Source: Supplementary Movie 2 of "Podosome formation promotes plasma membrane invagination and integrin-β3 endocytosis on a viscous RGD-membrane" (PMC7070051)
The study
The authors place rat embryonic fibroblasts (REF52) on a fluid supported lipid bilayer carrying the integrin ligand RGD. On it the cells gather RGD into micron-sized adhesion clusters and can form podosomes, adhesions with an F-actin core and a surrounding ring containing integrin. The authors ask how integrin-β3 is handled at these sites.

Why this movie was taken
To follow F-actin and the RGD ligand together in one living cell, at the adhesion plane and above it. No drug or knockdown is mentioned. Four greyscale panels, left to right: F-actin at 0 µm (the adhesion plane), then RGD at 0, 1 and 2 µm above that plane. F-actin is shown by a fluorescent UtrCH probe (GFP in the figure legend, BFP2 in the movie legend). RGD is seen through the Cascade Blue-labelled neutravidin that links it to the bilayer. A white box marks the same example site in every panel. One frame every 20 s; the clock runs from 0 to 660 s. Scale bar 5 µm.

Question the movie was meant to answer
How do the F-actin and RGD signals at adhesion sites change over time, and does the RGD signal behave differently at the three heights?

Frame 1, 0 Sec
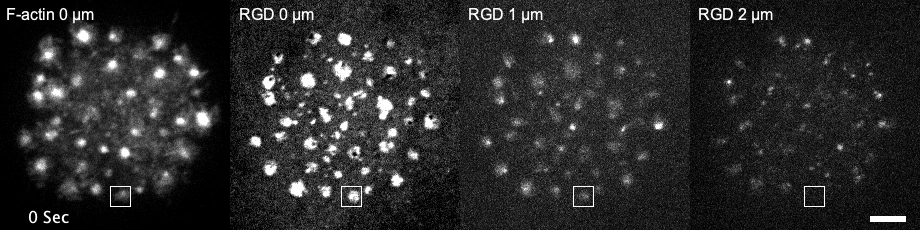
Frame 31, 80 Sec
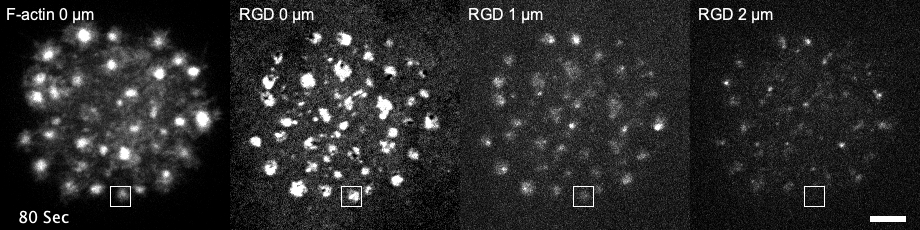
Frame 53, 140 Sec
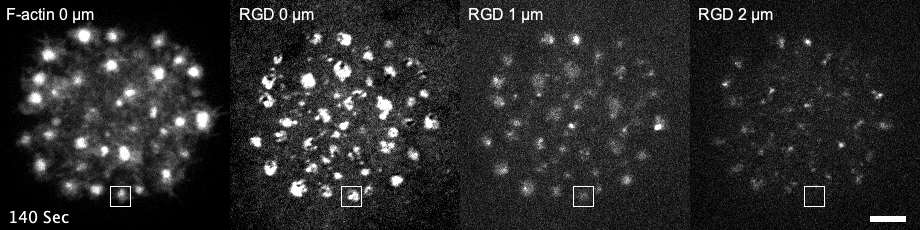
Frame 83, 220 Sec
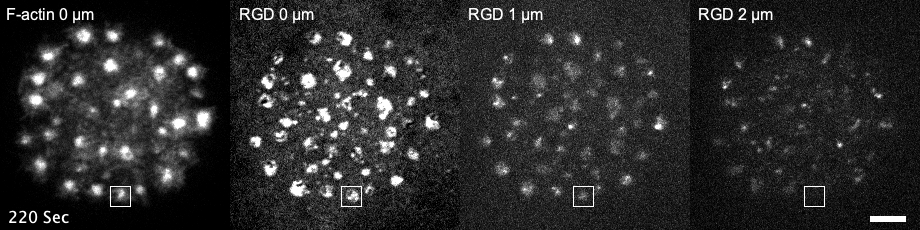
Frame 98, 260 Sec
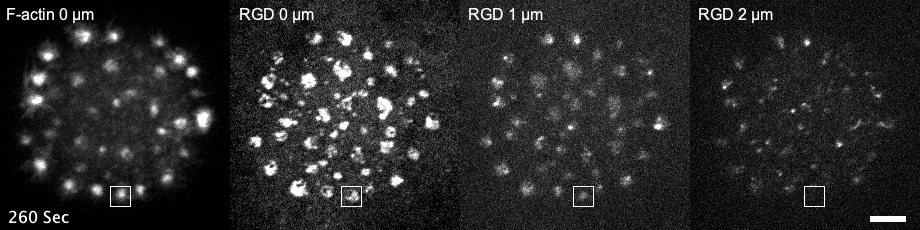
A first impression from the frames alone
Ligand rises stepwise above a podosome and stays up after its actin core is dismantled. Seen: UtrCH tightens into a core by 140 s, and bilayer RGD notches and then opens into a ring by 320 s. RGD brightens at 1 µm from 280-300 s and at 2 µm from 420-440 s. The 2 µm signal keeps rising to 560-580 s while the core falls apart (compact peak gone by 520 s, near meshwork level by 620 s). 1 µm weakens as 2 µm first strengthens, which out-of-focus light from one source would not do. Inference: integrin carries RGD-neutravidin off the bilayer on a bud or invagination. Core actin may matter for starting or lifting it but not for keeping it inside. The late 2 µm gain during core loss is the least expected part. Scission and integrin itself are not shown.

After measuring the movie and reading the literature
Ligand lifted above a podosome outlasts its actin
At one of 49 adhesion sites in one cell, bright specks of surface ligand appear first one and then two micrometres up and are still there after the actin core has gone; the paper prints this same event as an example of internalisation, and the other sites of the cell do not follow the same order.

What could not be tested comes first. Nothing in this movie marks membrane, integrin or vesicle closure, and no other movie opened has a raised RGD plane. Whether the ligand is cut off, and whether core actin matters for holding it, stays open. The test that could be run, aligning other sites of the same cell, went against a general rule.

The observation itself holds at the boxed adhesion, 1 of 49 sites. The actin core peaks at 420 s and is at or below its starting height by about 600 s. The ligand patch opens into a ring and refills as the core goes. Ligand appears at 1 µm at 280 s and at 2 µm at 380 s. It reaches its 2 µm plateau at about 540 s. Some 60% of that gain follows the actin peak.

Blur or a focus shift does not explain it. The 1 µm signal falls while the 2 µm signal rises, and whole-cell brightness in both planes is steady. A smaller spot peaks at 1 µm at 400 s and at 2 µm at 500 s in nearly the same place, as a rising object would. A local lifting of the membrane is not excluded.

My reading for this site is lift-off during core growth, then slow transit while the core turns over as usual. Other sites support only part of this. At 9 other core gains the 2 µm spot rose a minute later at 8 of 9, but the 1 µm spot fell on average and rose at only 3 of 9. Over 38 sites, core and 1 µm spot are anticorrelated even after the adhesion-plane signal is removed. So the boxed site's 1 µm rise during growth is unusual. At 9 core losses the 2 µm spot tended to rise before the loss (7 of 8) and not after it (3 of 9). A lag from 1 to 2 µm was seen at 26 of 48 other sites, no better than chance, and the boxed site ranks first. My first event test was affected by a whole-cell actin brightness step at 260 s; the numbers here have it removed.

The paper prints this same event in Fig. 1c, fading core and surviving 2 µm spot included, and reads it as internalisation. Fig. 4e plots the ring refilling during depolymerisation; Movie 3 zone 1 agrees, with a small refill. PMC4846324 already showed such ligand uptake. What is left is a remark on wording: the legend's 'as F-actin polymerizes' fits less than half of the 2 µm rise at this one site.

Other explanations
1. Blur from the 0 or 1 µm plane: for, those planes are brighter; against, 2 µm rises while 0 µm stays low and 1 µm falls from 170 to 101. About 5% for the main rise; blur may feed the early diffuse 1 µm glow.
2. Local lifting of the membrane or cell base at this margin site: for, it would also lower 1 µm as 2 µm rises; against, no global focus shift and RGD at 0 µm refills. Not excluded; about 15%.
3. Vesicle arriving from elsewhere: for, many 2 µm puncta in the cell; against, spots appear first at 1 µm at the same x-y. No tracking at faster rate possible at 20 s. About 10%.
4. UtrCH bleed-through: against, RGD 0 µm is darkest where actin is brightest. About 2%.
5. Core loss causes a lift, as a rule. At 9 other losses, step removed: 2 µm spot +60 s -2.2 vs null 1.0±4.3, positive 3 of 9; 60 s before loss +12.4 vs 1.3±4.1, positive 7 of 8. For: the 1 µm spot rose after loss (+11.4 vs 1.1±3.8, but positive only 5 of 9), at the time RGD 0 µm refilled (8 of 9). About 10% at 2 µm; open at 1 µm.

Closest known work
PMC7070051 (opened): Fig. 1c shows the same event with the internalisation reading; it does not remark on the order at 2 µm against core loss. PMC4846324 (opened), the nearest separate paper: RGD-neutravidin taken up with integrin-β3 from RGD membranes through Dab2/clathrin, measured 1-4 µm up, found with Rab5, active events lasting 2-25 min; in the passages read, uptake is not aligned to podosome core actin. Left as new: only the timing remark at 1 site. PMC3857171, PMC4179490, PMC5511353: search openings only, not opened, and none mentions ligand height against core loss. PMC3898747: could not be opened.

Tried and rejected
Global drift, focus shift, panel misregistration: rejected. The first event test (12 losses) was contaminated by the whole-cell actin step at 260 s; 5 of 12 losses fell at 240-280 s. Redone with the step removed in two ways (9 losses, 9 gains): same direction. Core-to-2 µm correlation: r 0.16-0.18 at +120 to +240 s over 34 sites, but only 0.07-0.09 (null sd 0.05) after removing RGD 0 µm and excluding the boxed site. Upward lag as a general feature: 26 of 48, p 0.12, boxed site first of 49. Nine other lasting 2 µm onsets: core afterwards mixed, no fixed order. All p values and null comparisons are uncorrected for several lags and signals, one cell.

